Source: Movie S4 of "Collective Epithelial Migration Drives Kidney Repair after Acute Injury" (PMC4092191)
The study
The authors use a 405 nm (violet) confocal laser to destroy a short segment of the GFP-expressing pronephric (larval kidney) tubule in living, anaesthetised zebrafish, as a model of acute kidney injury, and film the tubule afterwards. Segments of 20-100 µm were ablated in most experiments; the length in this fish is not stated.

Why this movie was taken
It is one of several time-lapse examples at different ages and tubule regions. This fish is 7 days post-fertilisation, from a line derived from 8 kb:GFP, i.e. Tg(atp1a1a.4:GFP); a figure that may show the same recording names the line ET11-9, so the line is slightly uncertain. The laser was aimed at the straight proximal-distal tubule. Green is GFP in the kidney tubule epithelium; GFP is bleached by the laser and lost from cells that die. Single panel; each frame is a flattened confocal stack, 12 min apart, 60 frames (about 11.8 h). No clock, scale bar or labels are visible in the supplied frames; the delay between ablation and the first frame and the head-tail orientation are not given.

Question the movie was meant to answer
What happens to the tubule epithelium at and beside the ablated segment over the following hours?

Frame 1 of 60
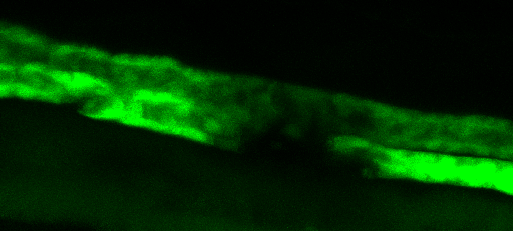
The zebrafish pronephros is a pair of simple tubes running along the trunk, each a single layer of polarised epithelial cells around a narrow lumen. Blood filtrate flows along this lumen toward the cloaca, helped by beating cilia, while the cells recover salts and solutes using basolateral Na,K-ATPase. The GFP line draws on a gene for one subunit of that pump, so GFP marks the transporting epithelium and fills its cells. Laser damage removes a short piece of this wall. The experiment asks whether the surviving cells on either side stay put, die, stretch, migrate or divide, and whether they restore a continuous tube.

The injury is already present. The brighter epithelium ends on both sides of a nearly GFP-free stretch, with a tapering dim edge on one side and a faint, ragged tip on the other. These weak edges may hold damaged or partly bleached cells; loss of GFP alone cannot separate bleaching from death. Farther away, bright walls flank a dimmer core, consistent with an intact epithelium around its lumen. A weaker, continuous band beside it, dimmest next to the gap, is probably the opposite tubule overlapping in the flattened stack and partly bleached, though this view cannot prove it.

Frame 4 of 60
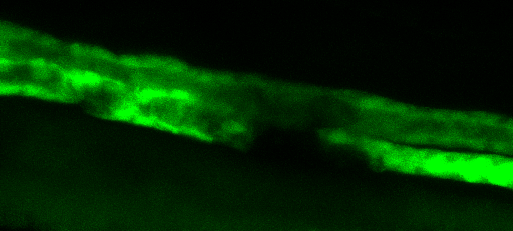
The two cut ends are already closing on each other: within 36 minutes the gap loses about a fifth of its length. The narrow tip on the brighter stump has advanced into the gap, and the dim fringe on the opposite stump has crept in by a similar amount, with a small GFP-positive clump now clearer within it. Epithelium well behind both ends also moves toward the wound, in opposite directions, so whole-fish drift alone cannot explain the change. Collective advance of the surviving cells fits best, though swelling or relaxation of the damaged tissue could contribute this early.

The faint GFP remnants inside the gap have faded, leaving it darker and more sharply bounded. Dying cells probably lost their contents or were cleared, but bleaching or movement out of the imaged depth could look the same.

In the fringed stump, the dim core stands out more between its walls, perhaps a lumen widening as fluid backs up behind the break. Without knowing flow direction, that is only a guess.

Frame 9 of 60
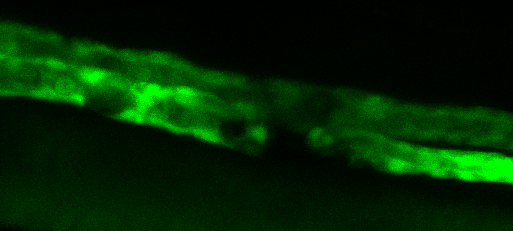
The surviving epithelium is closing the wound from both sides: over this hour the gap shrinks by roughly two fifths, fairly steadily, and drift of the fish cannot bring two cut ends together. Each end now leads with a compact, rounded GFP-positive tip. On the brighter stump, the tip stays joined to the main wall by a dim, drawn-out stretch, while the brightest epithelium lags behind. This suggests edge cells advancing and stretching those behind them, though passive pulling remains possible. On the opposite stump, by contrast, bright cells far behind the tip travel about as far as the tip does, as expected if a whole length of tubule migrates together. No division is visible.

Behind that tip, a round GFP-poor cavity has opened, perhaps trapped fluid, a vacuole or a dying cell. Farther back, another dark pocket has enlarged and bulges toward the tubule's outer side, while a GFP-rich bridge between it and the next chamber has become more distinct. My earlier idea of one widening lumen is therefore too simple; fluid may be trapped in separate compartments, or GFP-poor cells may be swelling.

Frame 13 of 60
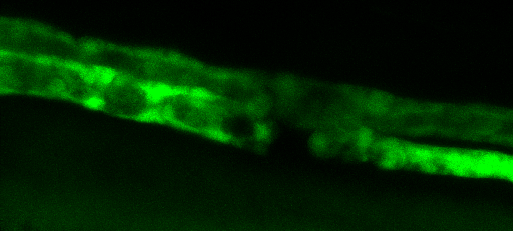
Closure has stalled at the tips while the epithelium behind them catches up. Over these 48 minutes the gap barely changes beyond frame-to-frame flicker, yet in the stump with the cavities the GFP-rich cells and dark pocket move toward the wound more than their tip does, shortening the distance between them. The neighbouring tubule shifts the same way there, but the far part of the opposite stump moves the other way, again toward the wound, so simple drift of the fish is not the explanation. The shortening suggests collective movement and compaction; the neighbour may be pulled along or may be moving itself. In the opposite stump, the rounded tip has broadened and the drawn-out stretch behind it has thickened, with a brighter GFP clump now within it. Cells are probably moving into this thin region, which argues against the tip simply stretching a passive sheet.

The GFP-rich bridge between the two chambers has thinned midway, leaving wedges at opposite walls, while the pocket has become rounder. Distended lumen chambers may be reconnecting, or swollen cells may be squeezing their neighbours; the flattened stack cannot tell. The black cavity at the tip persists.

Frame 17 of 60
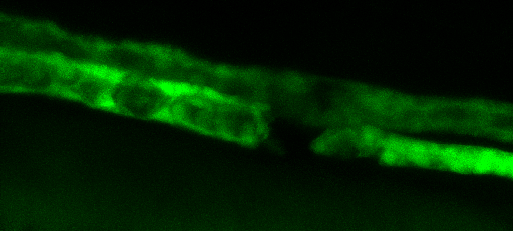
The cut ends give back a little ground while the stump with the cavities reshapes its open end into what looks like a closed, rounded cap. The gap widens slightly over these 48 minutes, with both tips drawing back by a small amount, probably as the edge cells round up or the cap re-forms under tension. The black cavity near the tip fills with dim GFP, and a thin, curved GFP-positive rim now bounds the end. Neighbouring cells have probably spread around the cavity, but its collapse or a shift in depth could look similar.

Farther back, the brightest cells and rounded pocket still advance together, so this epithelium is compacting behind a tip that is not advancing. The adjacent neighbouring tubule shifts nearly as far, so this interval alone does not separate active movement from shared displacement. A faint projection reaching into the gap could be an edge cell's protrusion or debris.

The opposite tip changes from rounded to wedge-shaped, and the GFP clump behind it merges into a broader shoulder. Its nearest bright wall stays put. The ends remain unjoined.

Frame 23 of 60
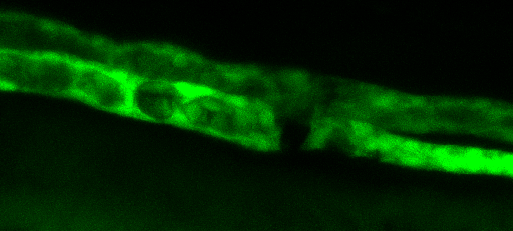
Closure has resumed, with both fronts advancing. Over these 72 minutes the gap narrows by almost half, mostly in the later frames; the cavity-bearing front covers more of the distance, but the opposite edge contributes too. How unequal they really are is uncertain, because the neighbouring tubule beside the gap also shifts toward the opposite stump. The cavity-bearing stump's rounded cap becomes a blunt front across the tubule's width, and its faint projection disappears, perhaps absorbed as the edge advances. The brightest cells far behind travel farther than the front, so the epithelium is still moving collectively and compacting.

The GFP-rich bridge behind the pocket has become a continuous, thicker column, which weakens my earlier idea that lumen chambers were reconnecting there. Cells probably crowd together between the compartments, though a change in depth could contribute. The pocket itself is somewhat narrower, with GFP-positive material now inside, possibly a cell intruding or shed debris.

The opposite edge steepens as the shoulder behind it brightens, probably as cells gather there. The ends remain separate, and no division is evident.

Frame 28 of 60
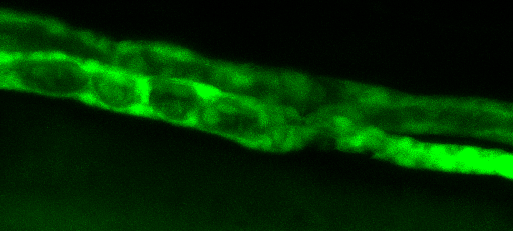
The two epithelial fronts have now met, or very nearly so. The gap narrows to a slit over the first 36 minutes, and in the next frame GFP-positive tissue touches across it, then persists as a thin, dim bridge. Edge cells have probably made contact and may be forming junctions. Overlap in depth could mimic this, especially with the other tubule so close, and a dark notch on the outer side suggests the join is incomplete.

Both sides close the last of the gap. While the slit narrows the two edges advance by similar amounts, and the cavity-bearing stump then makes the final step. Its front advances at least as far as the bright cells and round pocket behind it, and these now clearly outpace the neighbouring tubule, so the epithelium moves as a unit rather than compacting further. The opposite stump's GFP-rich shoulder also moves clearly toward the wound.

Farther back, the outermost visible chamber lengthens and becomes more sharply outlined while the GFP-rich partition persists. Contact therefore shows no sign yet of restoring an open lumen, although flow is not visible here. No division is evident.

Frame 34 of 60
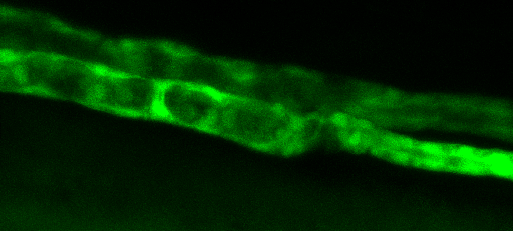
The closure remains an incomplete bridge while the cavity-bearing stump keeps moving up behind it. The front and the opposite edge barely shift over these 72 minutes, but the GFP-rich partition and round pocket advance clearly, faster toward the end. Compaction has therefore resumed, with the chamber nearest the wound now pressing closer to the front. The upper wall behind the partition thins, as if cells there are being stretched by the tissue ahead.

At the join, thin GFP-positive strands outline a small dim space, and the dark outer notch persists. Edge cells may be extending thin processes around trapped fluid or debris; a sealed wall is not yet visible.

The partition narrows, then turns broader with a dimmer middle in the latest frame, perhaps two apposed cell layers beginning to part. The chambers behind it lose their sharp outlines as GFP-positive material appears inside. In the opposite stump, a dim core now shows between brighter walls, possibly its lumen, although lower overall signal or a depth shift could reveal it. No division is evident.

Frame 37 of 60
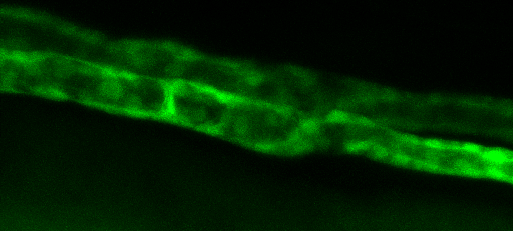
The opposite stump opens what looks like a lumen along its whole visible length, while the epithelium strengthens its bridge along one wall. Over these 36 minutes the stump's solid bright plug separates into two walls around a dim core. The core deepens first in the part nearer the join and reaches the far end a frame or two later, and the narrow tubule beyond the shoulder widens by about a third. Fluid pushed in from the join side, distending a collapsed lumen, would explain both the spread and the widening, and would make the cavity-bearing stump the upstream one; that is an inference. Cells may instead be thinning against the wall, and GFP signal falls at the same time in the other tubule too, so a depth shift could exaggerate the dim core.

At the join, the small strand-bounded space disappears and a thicker arch of GFP-positive tissue links the front to the opposite stump's inner wall, beside the other tubule. The outer side remains dark, so repair is asymmetric and neither a sealed tube nor a through-lumen is evident.

The cavity-bearing stump keeps advancing, its partition, pocket and front now together. The partition narrows to a slender column flared at both walls, which weakens my suggestion that two cell layers were parting; cells there are probably squeezed or stretched between chambers. No division is evident.

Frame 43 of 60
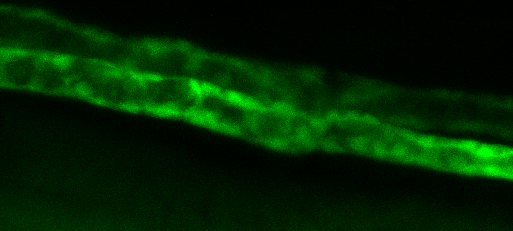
The epithelium is now closing the outer side of the join, which had lagged behind. GFP-positive tissue fills the dark outer notch, mainly over the first 48 minutes, and by the latest frame a nearly continuous outer wall runs across. Cells have probably spread around the remaining opening, although overlap in depth could hide a gap. A curved rim still crosses the join, so the lumens are not visibly connected there.

Behind it, the cavity-bearing stump keeps compacting: the partition advances steadily and farther than the front or the overlapping tubule, and the pocket shortens. The partition itself thins to a fine strand while GFP-rich tissue persists or thickens at both walls. This revives the idea, which I had played down, that neighbouring chambers are reconnecting: cells plugging the lumen may be withdrawing into the walls, though rotation out of view could contribute. The front's outward bulge flattens, perhaps as trapped fluid redistributes or the wall tightens. No division is evident.

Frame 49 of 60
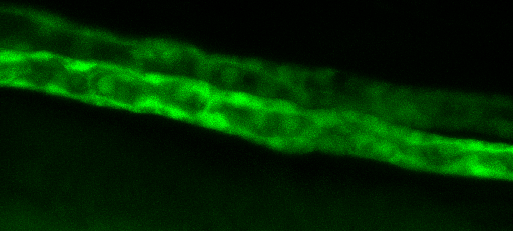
Both stumps are still feeding epithelium toward the repair although the joined front has almost stopped. Over these 72 minutes, in the cavity-bearing stump, a bright wall patch far back moves about twice as far as the partition, which in turn moves a little more than the front. The rear patch clearly outpaces the neighbouring tubule, but the partition does not. In the opposite stump the far wall moves the other way, also toward the join, and farther than the wall near it. This graded, two-sided movement cannot be drift; it fits cells compacting behind a completed contact, with the rear now catching up.

At the join, the crossing rim gradually blurs into more even GFP signal, and the outer indentation softens. Cells are probably spreading and blending the two ends into one wall, though lower contrast or a depth shift could contribute. No continuous lumen is visible there; the opposite stump's dim core near the join becomes less distinct, while another becomes clearer farther away.

The fine partition persists, weakening my renewed suggestion that its chambers were reconnecting. Behind it, a GFP-positive body near the outer wall becomes rounded and more central, partly encircled by a thin rim. It may be a cell bulging or shed into the lumen; rounding before division is possible, but no division is evident.

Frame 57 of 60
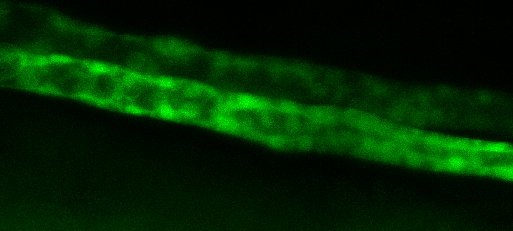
The wound stays bridged while epithelium on both sides keeps crowding toward it. Over these 96 minutes, in the cavity-bearing stump, the bright wall patch far back moves most and the partition less, while the former front hardly moves. In the opposite stump the far wall moves the opposite way, toward the join, by nearly as much as that rear patch, while the wall near the join stays put. Movement from both ends toward a stationary join cannot be drift, although the neighbouring tubule shifts about as much as the partition. Cells are probably still being drawn in to pack the repaired region. At the join, the outer indentation smooths further and GFP is more even, as expected if cells from both ends are blending into one wall. No dim core runs clearly through it, so an open lumen is not shown.

The partition thickens from a fine strand into a broad GFP-rich column, mostly in the first 36 to 48 minutes, then holds. Cells are probably packing together there, though rotation could contribute; this argues further against its chambers reconnecting. Behind it, dark spaces enlarge and the rounded GFP-positive body loses its outline without producing two visible daughters, which weakens the pre-division reading. It may have flattened, broken up or left the imaged depth.

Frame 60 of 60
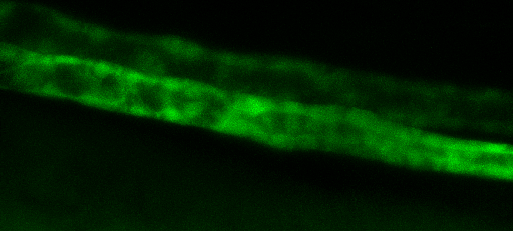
The repaired tubule is settling: over these last 36 minutes the bridge persists, the former front is still, and the inward movement slows on both sides. The rear wall patch now advances little more than the neighbouring tubule does, and the far wall of the opposite stump creeps toward the join at less than half its earlier pace. Crowding has therefore slowed, but three frames are too few to say it has stopped.

The one clear change is local. The GFP-rich partition moves on, broadens on its wound-facing side, and the pocket ahead of it shortens and dims, so the partition had not simply settled as I said. Cells are probably packing into that space as its fluid is lost, though rotation could contribute.

Across the movie, surviving epithelium closed the gap by advancing from both sides, farther in the cavity-bearing stump, with compaction behind each end. No division was seen, so migration and spreading best explain closure, although without a nuclear marker some divisions could be missed; in younger zebrafish, tubule repair by migration was reported not to depend on proliferation (PMC6131511). The wall looks nearly continuous, but an open lumen through the join and restored flow remain unproven.

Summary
The pronephric tubule is a single-layered transporting epithelium around a lumen, so an ablation breaks both its wall and its flow path. At the first frame, two GFP-positive stumps flank a nearly GFP-free gap. Both ends advance at once, and by 1.6 h (frame 9) the gap is about half its starting length, while rounded GFP-poor chambers appear in one stump. The tips then stall and draw back slightly (about 2.4–3.2 h), but the epithelium behind the cavity-bearing tip keeps moving up. Advance resumes by 4.4 h, and the fronts touch or nearly touch at about 5.2 h (frame 27). Tissue first bridges the side next to the other tubule. Between about 6.6 and 7.2 h (frames 34–37) the opposite stump changes from a solid plug to two walls around a dim core and widens by about a third. By 8.4 h (frame 43) the outer wall is nearly continuous. Epithelium far back on both sides keeps converging on the stationary join until about 11.2 h, then slows. The final wall is nearly continuous; an open lumen through the join is not shown.

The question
The movie answers this partly. It clearly shows surviving epithelium beside the injury closing the gap: both stumps approach in frames 1–9 and again in frames 20–27, contact appears near frame 27, and the outer wall fills by about frame 41–43. Landmarks well behind each edge also move toward the wound, in opposite directions on the two sides, which drift cannot produce and which supports collective migration with compaction. The neighbouring tubule is not a clean drift reference, because it moves too. No division was seen, but without a nuclear marker some could be missed. The fate of the ablated cells is unclear, because bleaching and death look alike. Flattened stacks cannot prove sealed junctions, and restored flow was not tested.

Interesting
1. The two stumps contribute unequally: the cavity-bearing one moves farther, especially well behind its edge. In younger fish, cells on the head side of an injury reverse their normal headward migration, while those on the tail side speed up (PMC9322613). I am fairly confident of the asymmetry behind the edges, less so at the edges themselves, and not of its cause. Establish head-tail orientation, add a fixed landmark, track photoconverted cells in both stumps, and repeat with flow blocked.

2. GFP-poor chambers, separated by GFP-rich partitions, form in the cavity-bearing stump and partly persist to the end. They may be lumen holding backed-up fluid, which would make this the upstream side, or swollen cells or vacuoles. Another fish in the same study shows similar chambers on one side of its gap, and its legend describes obstructive dilatation upstream, which favours the lumen reading. Apical and membrane markers in unflattened stacks, plus filtered fluorescent dextran, would test it.

3. The opposite stump's dim core appears about 1.4 h after contact, first in the part nearer the join and then farther out. Fluid entering from the join side and reopening a collapsed lumen would explain this order and the widening, even though no through-lumen is visible. My confidence is moderate, because signal falls at the same time and a depth shift could contribute. An apical reporter with dextran would time lumen opening against contact.

4. The neighbouring tubule may have been hurt as well. Its stretch beside the wound starts at about a third of the brightness of its flanks and evens out by about 7 h, while its tissue on both sides moves toward that stretch in the first hours. Bleaching alone would not move landmarks, though mechanical coupling to the injured tubule could. In another movie of the study the neighbour opens a gap of its own. Ablation restricted in depth, with a death marker, would separate these.

